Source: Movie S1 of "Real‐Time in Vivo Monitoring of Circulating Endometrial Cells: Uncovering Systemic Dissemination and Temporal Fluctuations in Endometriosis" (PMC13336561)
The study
The authors build a mouse model of menstruation and endometriosis. Ovariectomised C57BL/6 mice receive dissociated endometrial cells from EGFP transgenic donors in the uterine cavity and tdTomato endometrial fragments on the abdominal wall. Estradiol and progesterone are given, then progesterone is withdrawn to induce a menstruation-like phase. The authors ask where endometrial cells go in the living animal.

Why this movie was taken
It belongs to the two-photon intravital imaging of the exposed endometrium in anaesthetised mice, according to the text in the menstrual phase (the movie's own caption gives no details). Three panels, left to right: CD31 (red, blood vessels, labelled by PE anti-CD31 antibody injected into the tail vein), EGFP (green, donor-derived endometrial cells) and merge. The authors' yellow box and white arrow mark a region of interest. The printed clock runs from 0 to 13.0 min over 27 frames, so about 0.5 min per frame. Scale bar 100 µm.

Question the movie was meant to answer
Where are the EGFP-positive cells relative to the CD31-labelled vessels, and do their positions change over time?

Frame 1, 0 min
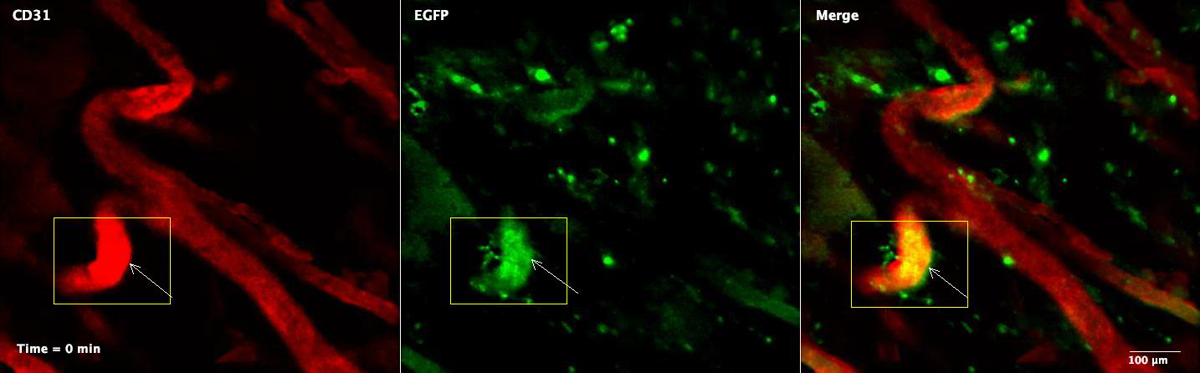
This is the mouse endometrium, a hormone-dependent lining whose stroma and glands are fed by a dense vascular bed. Estradiol and progesterone build and maintain it. In menstruating species, progesterone withdrawal brings inflammation, matrix breakdown, vessel constriction and leakage, then shedding, so the tissue loosens just as its vessels become fragile. The experiment asks whether donor EGFP endometrial cells in such tissue lie beside, against or inside vessels, and whether they move.

At the start, the vascular tree is largely continuous: a broad, tortuous vessel, probably a venule, bends sharply and runs on with a narrower neighbour. CD31 label spans the vessel's width rather than only outlining its walls, consistent with endothelium seen face-on plus circulating antibody or labelled platelets and leukocytes. EGFP-positive bodies, single and clustered, are scattered mostly between vessels, and some are small enough to be fragments.

The boxed segment differs: CD31 is so intense that it saturates, which would hide any gaps, and EGFP fills much of its outline, with granules along one edge. Weaker CD31 continues at both ends and at one arches over to the broad vessel, so this is probably a curved limb of the same network. Donor cells may be packed inside or against it, perhaps with stagnant blood. However, the bright bend of the main vessel and two vessels near the field's margin also carry fainter, vessel-shaped EGFP signal, so autofluorescence or bleed-through could contribute, although the broad vessel has strong CD31 with almost no EGFP. One view cannot prove a luminal position.

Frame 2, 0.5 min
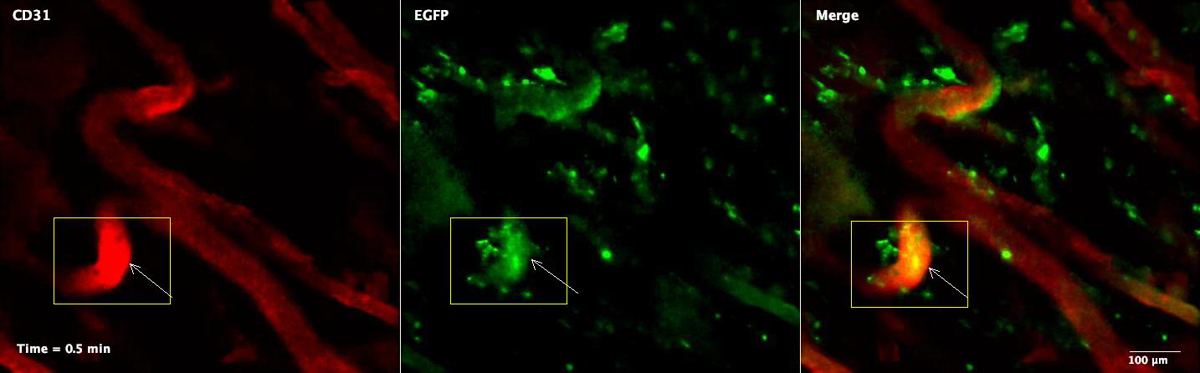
The vascular tree holds its position over this half minute, but EGFP is redistributed within two of its segments. At the main vessel's sharp bend, EGFP now reaches further along the vessel and forms a crescent along the outer curve, while CD31 there is no brighter. In the boxed segment CD31 stays intense, yet EGFP shrinks from filling most of the width to a patchier core, and the granular cluster along its edge becomes more prominent. EGFP and CD31 therefore vary independently, which weakens simple PE bleed-through as the explanation, though not autofluorescence.

EGFP-positive material may be shifting within or along these vessels, but many bodies between vessels also change outline together, one now showing long extensions. Thirty seconds is short for cells to remodel that much by crawling, so breathing or uterine contraction probably moved the tissue through the focal plane. The round EGFP body beside the main vessel stays put, consistent with an attached cell.

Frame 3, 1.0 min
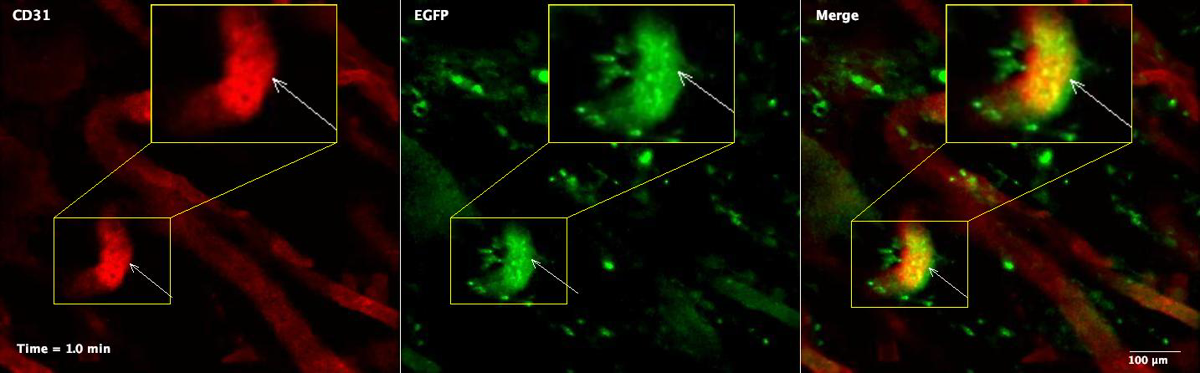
EGFP-positive material again fills most of the boxed vessel segment, so its apparent shrinkage half a minute ago was not a lasting loss of cells. The enlarged view shows mottled EGFP, with bright grains roughly the size of small cells or fragments, overlapping a CD31 signal that is itself speckled with dark spots. Packed donor cells mixed with labelled blood or endothelium would look like this, but no cell outlines are resolved.

EGFP also extends past CD31 along the outer curve, while CD31 stands alone along the inner one. Donor cells could therefore coat the wall, although tissue motion between channels could shift the signals.

The granular bodies beside the segment remain outside the CD31 signal. Between vessels, the cell with long extensions now looks compact, while neighbouring bodies shift slightly, again favouring tissue movement over crawling. The main vessel's sharp bend is now covered, so its EGFP cannot be followed.

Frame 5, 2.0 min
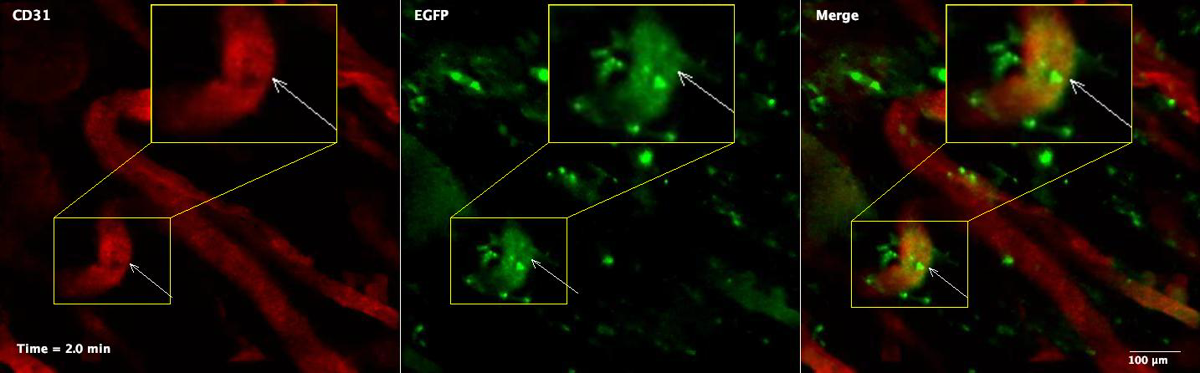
The boxed vessel changes its contents while the tissue around it holds still. CD31 signal first intensifies until nearly uniform, then falls sharply, so that dark gaps show within the vessel. The diffuse EGFP signal also fades, by about a third, though it still fills the segment. Out of it stand first several small grains near the bend, then one compact body roughly 10–15 µm across, about the size of a cell.

That body lies within the vessel outline, at the edge of a dark gap in CD31. A donor cell displacing labelled blood would look like this, and bleed-through would not, though a cell pressed on the wall from outside remains possible.

The granular bodies beside the segment and the round cell by the main vessel barely move, so sideways tissue motion explains this poorly. Slow or intermittent flow probably rearranged a plug of labelled blood and donor material, but a small focal shift is not excluded. Whether the grains merged into this body or it newly arrived cannot be told at this frame rate.

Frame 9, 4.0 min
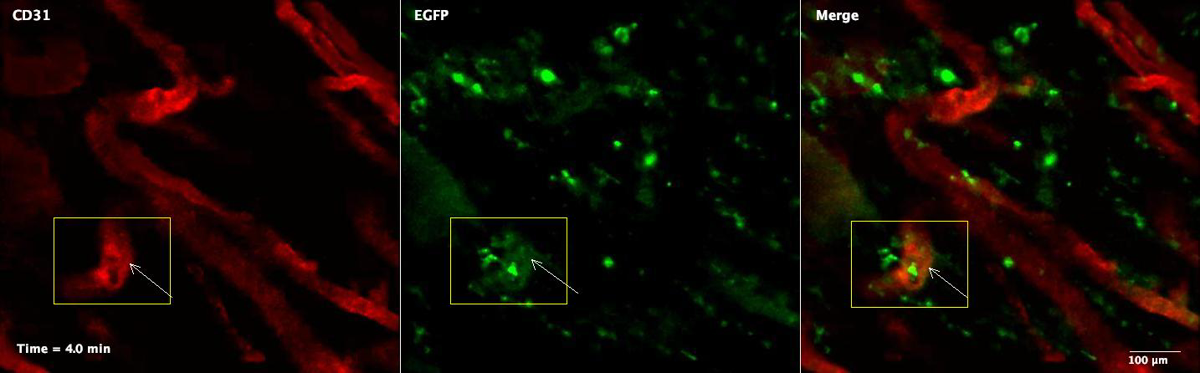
A donor cell or small cluster creeps across the bend of the boxed vessel rather than being carried through it. In 2 min the compact EGFP body moves about 17 µm, roughly its own width, inward from the outer curve. The gap in CD31 sharpens into a dark oval, blurs at 3.5 min, then reappears ringed by CD31, with the body lying in or against it. Flowing blood would normally clear a free cell within one frame, so the cell is probably adherent, slowly crawling or held in near-stagnant blood. A cell outside the vessel, pressed into a fold of its wall, would look similar.

The diffuse EGFP, still filling the segment at 2.0 min, fades by 3.5 min. Vessel edges across the field also sharpen at 4.0 min, so a focal shift probably contributes, and I would now lean less on rearranged flow.

The uncovered main bend is about as CD31-positive as at the start, with roughly a quarter of the EGFP, further evidence against bleed-through.

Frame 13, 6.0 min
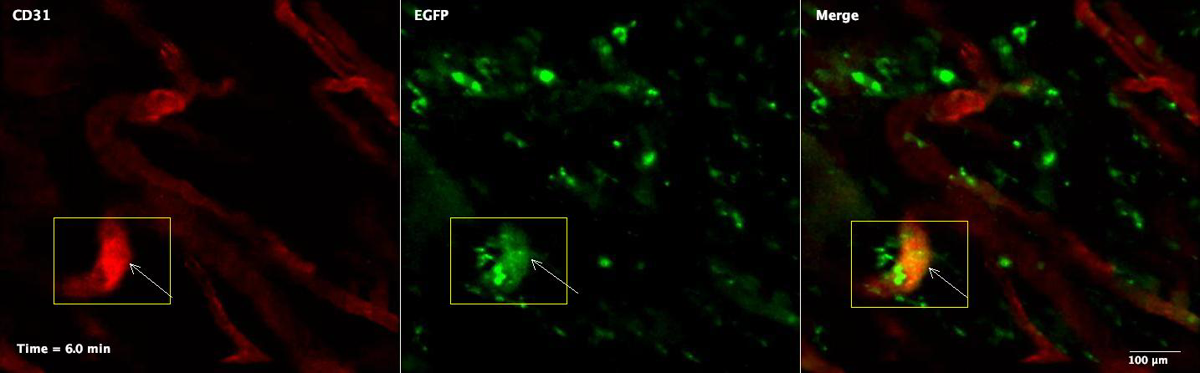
The donor EGFP body at the boxed bend keeps moving inward across the vessel, now faster. Between 4.0 and 5.0 min it shifts about 25 µm, from the dark CD31 gap to the inner curve, then stays there, while the granular bodies alongside barely move. Stromal or epithelial cells would probably not crawl so fast. Leukocytes might: monocytes patrolling the endothelium average about 9–17 µm/min in microvessels (PMC5742122), and a donor cell suspension could include leukocytes, although nothing here identifies them. Weak flow or vessel deformation may instead have pushed it, unless a different cell came into focus. By 6.0 min it is an elongated, lobed mass, perhaps several touching cells, straddling the CD31 edge, so inside and against the wall both remain possible.

CD31 fills the former gap from 5.0 min, but diffuse EGFP stays low until 6.0 min, when it spreads through the segment again. Simple bleed-through does not explain that lag. Labelled blood and donor material may be refilling a sluggish vessel, yet the main vessel dims meanwhile, so a focal shift probably contributes. Small EGFP bodies along the main vessel hold position, consistent with attached or perivascular cells.

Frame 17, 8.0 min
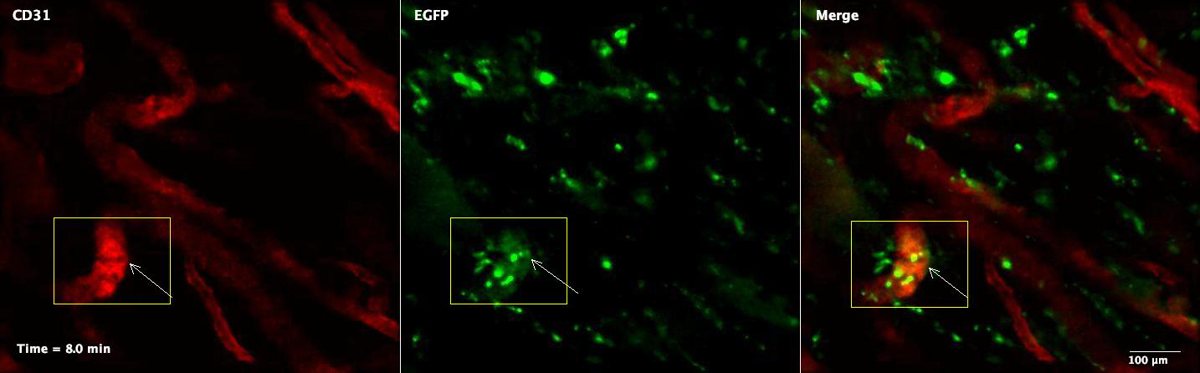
The donor EGFP mass at the boxed bend loosens into several separate, roughly cell-sized bodies, supporting the earlier guess that it was several touching cells. It is still a compact clump on the inner curve at 6.5 min and shows two touching bodies at 7.0 min. By 7.5 min it resolves into several bodies, and by 8.0 min these spread across and along the vessel outline, the uppermost lying about 30 µm from the former clump, while the granular bodies beside it move little. Cells slipping apart in sluggish blood or crawling on the wall would explain this, though new cells entering the focal plane would look similar.

CD31 in the segment becomes perforated by small dark spots, which shift between frames, as unlabelled cells moving in labelled plasma might. However, the spots do not clearly match EGFP bodies one to one, and similar gaps appear at the main bend, which has little EGFP. I therefore leaned too heavily on CD31 gaps as a sign of donor cells. A vessel loop appearing elsewhere and a stromal EGFP body fading indicate some focal drift, so a luminal position remains likely but unproven.

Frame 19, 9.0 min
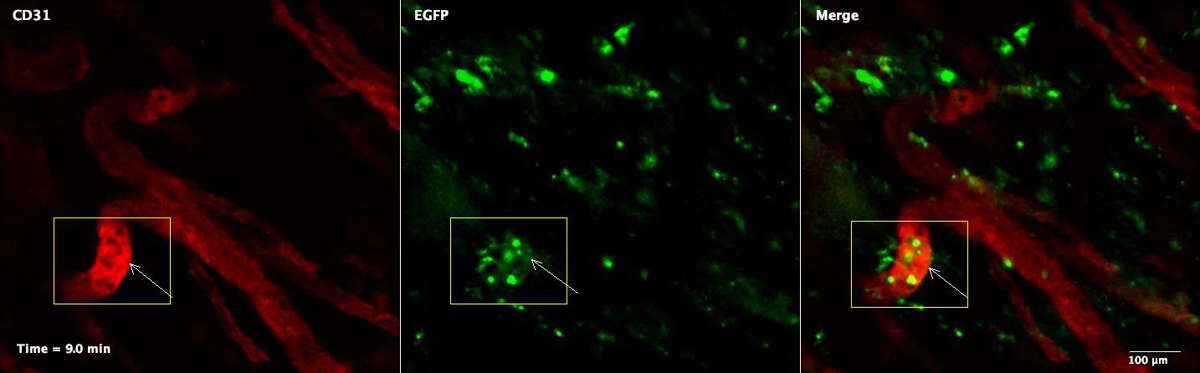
Donor cells in the boxed limb now behave differently from one another. Two EGFP bodies near the bend hold within about a cell's width, but the uppermost advances about 30 µm in this minute, away from the bend and toward the limb's connection with the broad vessel, unless a neighbour took its place between frames. Others fade or appear, while the granular bodies alongside barely move. Free-flowing blood would carry a cell out of view within a frame; this pace suits crawling on the wall, as leukocytes do, or drifting in near-stagnant blood.

CD31 again runs clearly over the far end of the limb into the broad vessel alongside, so donor cells inside it would have a route into the wider circulation. This junction and that vessel regain the brightness they had at 0 min as a thin vessel beside them dims, so the focal plane here has probably returned near its starting depth, rather than new filling having occurred. Yet diffuse EGFP, after rising at 8.5 min, is only about a quarter of its starting level, so focus alone probably does not explain its loss. Round, cell-sized bodies remain within the CD31 outline, which favours a position in the lumen or on its wall.

Round CD31 gaps multiply, but only some could match these bodies. A ringed gap at the main bend has no clear EGFP, so other unlabelled cells or branch openings probably make such gaps too.

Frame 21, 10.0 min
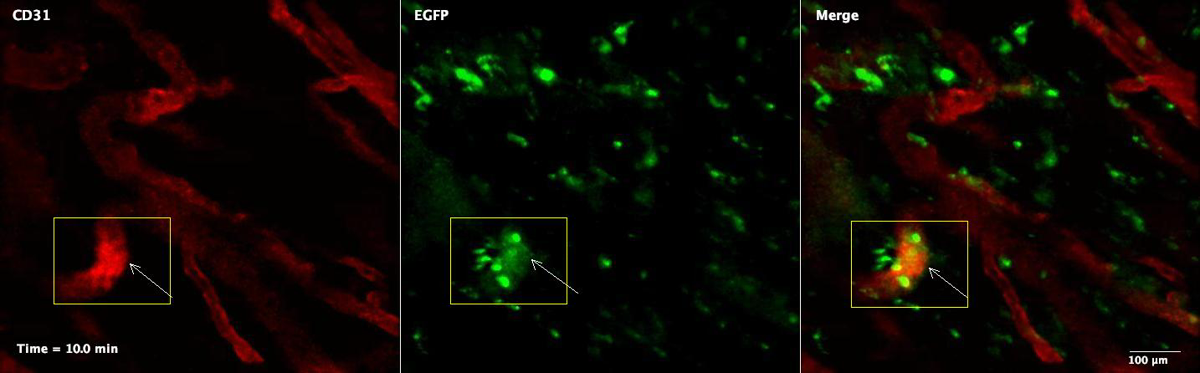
A donor cell begins to travel along the boxed venous limb. The small EGFP body at the inner side of the bend moves about 26 µm over the minute, following the inner curve up the limb toward its junction with the broad vessel. The upper body moves only about 10 µm, the lower one shifts about 15 µm back toward the bend, and the middle body fades into returning diffuse EGFP. The granular bodies outside hold still. Such unequal paths argue against tissue motion or steady flow carrying everything along. They suit a cell crawling on or along the wall at a leukocyte-like pace, or loosely held cells in sluggish blood, although different cells entering focus could mimic them.

CD31 in the limb changes from perforated to lengthwise streaks at 9.5 min, then to an almost unbroken signal, while EGFP bodies persist. The gaps are therefore not simply donor-cell shadows. Moving unlabelled blood cells or a different depth in the vessel could alter them.

The broad vessel and its junction fade as the thin vessel sharpens into paired CD31-positive walls, the endothelium in section. This opposite change supports focal drift, not loss of perfusion or of the connection, and probably also explains some of the changes in diffuse EGFP.

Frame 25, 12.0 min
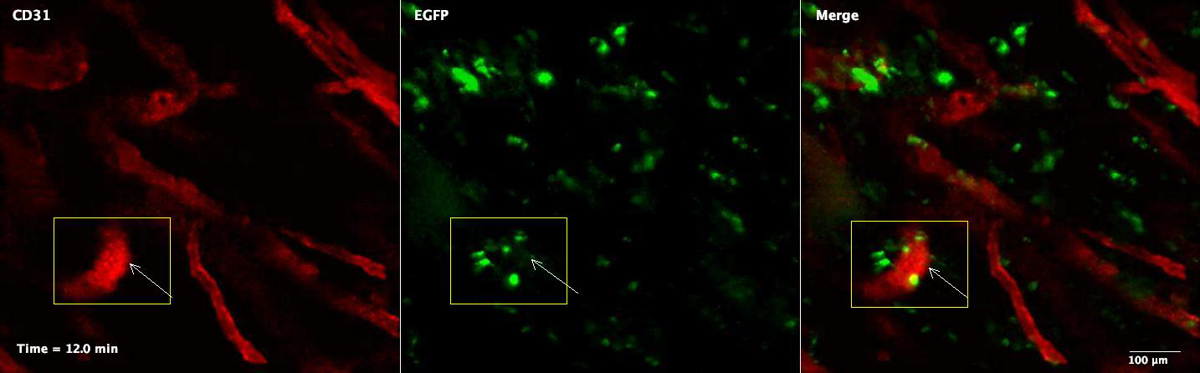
One donor EGFP cell keeps advancing along the inner side of the boxed venous limb, toward its connection with the broader vessel. It covers about 40 µm in these 2 min, and nearly 80 µm since 8.0 min, in steps of at most about 17 µm per half minute. Static EGFP bodies elsewhere shift only about 6 µm over those 4 min, so tissue motion does not explain it. The lower body instead drifts about 20 µm toward the outer edge of the bend, and the upper one shifts less and dims. A roughly 20 µm/min path hugging the wall, while neighbours go elsewhere, fits leukocyte-like crawling (9–17 µm/min for monocytes in microvessels, PMC5742122) or a loosely attached cell nudged along in near-stagnant blood. No cell is seen leaving the limb.

At 11.0 min CD31 in the limb drops sharply while the main bend brightens, then both reverse within half a minute. The EGFP bodies stay visible throughout, so they may lie at a slightly different depth, perhaps near or outside the wall, or labelled blood briefly changed around attached cells. By 12.0 min CD31 is strong again but diffuse EGFP has almost gone.

The round CD31 gap at the main bend keeps nearly the same place and has no clear EGFP, so a fixed feature, such as a branch opening, is likelier than passing blood cells. The main vessel's outer curve fades as the thin vessel sharpens, so focal drift continues.

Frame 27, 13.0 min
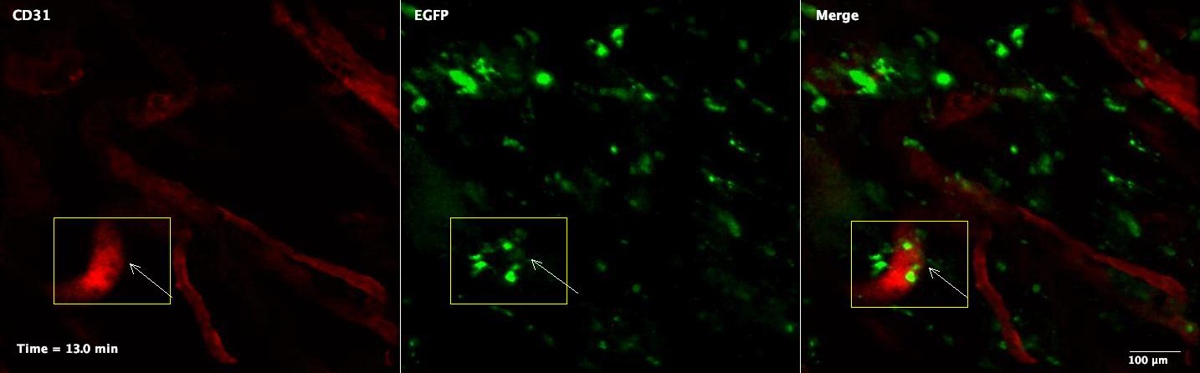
The donor cells in or against the boxed venous limb stay put to the end. The cell that had been travelling up the inner curve now stops, and the lower body also holds within about half a cell's width, as do the granular bodies outside. The upper body brightens at 12.5 min, then almost disappears, most simply by leaving focus. CD31 in the limb falls at 12.5 min and partly recovers by 13.0 min while the EGFP bodies first brighten and persist, the same uncoupling as at 11.0 min. The last recovery comes as CD31 dims across the rest of the field, so a focal change probably contributes. At the end, the lower body and the one that had been travelling lie within the CD31 outline.

The neighbouring thin vessel appears to shift by up to about 45 µm, yet EGFP bodies across the tissue barely move, so an oblique vessel is probably being sectioned at a changing depth.

Over 13 min, most donor material lies between vessels, while a few cells overlap one venous limb. One follows its inner curve for about 80 µm, others rearrange locally, and none visibly leaves. This fits crawling or loosely attached cells in sluggish blood. It neither shows them entering or circulating nor, without depth views, proves a luminal position.

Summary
The endometrium's stroma and vessels are maintained by estradiol and progesterone. In menstruating species, progesterone withdrawal loosens matrix and weakens vessels, which could bring free endometrial cells close to blood. Here, donor EGFP bodies lie mostly between CD31-labelled vessels and largely hold position for 13 min. The exception is one curved venous limb, joined at its far end to a broad vessel. At 0 min diffuse, mottled EGFP fills much of its outline. By 2.0 min a compact, cell-sized body stands out at the bend and moves inward, slowly until 4.0 min, then about 25 µm by 5.0 min; by 6.0 min a lobed mass lies on the inner curve. This resolves into separate bodies by 8.0 min. One of them then follows the inner curve for nearly 80 µm by 12.0 min, toward the junction, and stops; others move less or in other directions. Diffuse EGFP comes and goes, and is almost gone at the end. Crawling cells, or loosely attached cells in sluggish blood, would probably behave this way. Vessels sharpen and fade elsewhere, so focal drift accounts for part of the change.

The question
The movie answers partly. Most EGFP-positive material is extravascular, visible throughout, and some sits close beside vessels. A few cell-sized bodies overlap the boxed limb's CD31 signal, clearest at 2.0, 8.0–10.0 and 13.0 min. Their positions do change: about 25 µm between 4.0 and 5.0 min, about 30 µm for the uppermost body between 8.0 and 9.0 min if it is the same cell, and nearly 80 µm for one cell from 8.0 to 12.0 min, against about 6 µm for static bodies elsewhere. The travelling cell heads along the limb toward the broad vessel, but not all bodies share that movement and none visibly exits. Changes in EGFP independent of CD31 argue against simple bleed-through. However, without depth views, the frames cannot separate cells in the lumen from cells on or outside the wall, and focal drift limits tracking. Entry into blood and circulation are not shown.

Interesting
First, granular EGFP bodies line one side of the boxed limb and barely move while one cell beside them travels at about 20 µm/min. Patrolling monocytes crawl at about 9–17 µm/min in microvessels (PMC5742122), so the traveller may be a donor leukocyte rather than a stromal or epithelial cell. The granular bodies could be donor cells anchored around the vessel or phagocytes holding donor debris. The movement is fairly certain, the identities are not; fast z-stacks with CD45, macrophage and epithelial markers would test them.

Second, diffuse EGFP in the limb fades and returns while discrete bodies persist. Fainter diffuse EGFP also fills the main bend and two marginal vessels early, but hardly the broad vessel, and declines there too. This could be EGFP released by dying cells, out-of-focus cells or autofluorescence. At 9.0 min, when the junction is as bright as at the start, the limb's diffuse EGFP is about a quarter of its first level, so focus alone is unlikely to explain it. Confidence in a cause is low; spectral imaging, a viability dye and EGFP-negative donors would separate these.

Third, CD31 signal fills many vessels early, whereas the thin vessel shows paired walls by 10.0 min and the limb stays mostly bright. Labelled blood may clear unevenly, marking local stasis, but focal drift is at least as likely. A second plasma dye, with line scans of red-cell speed, would measure flow directly.

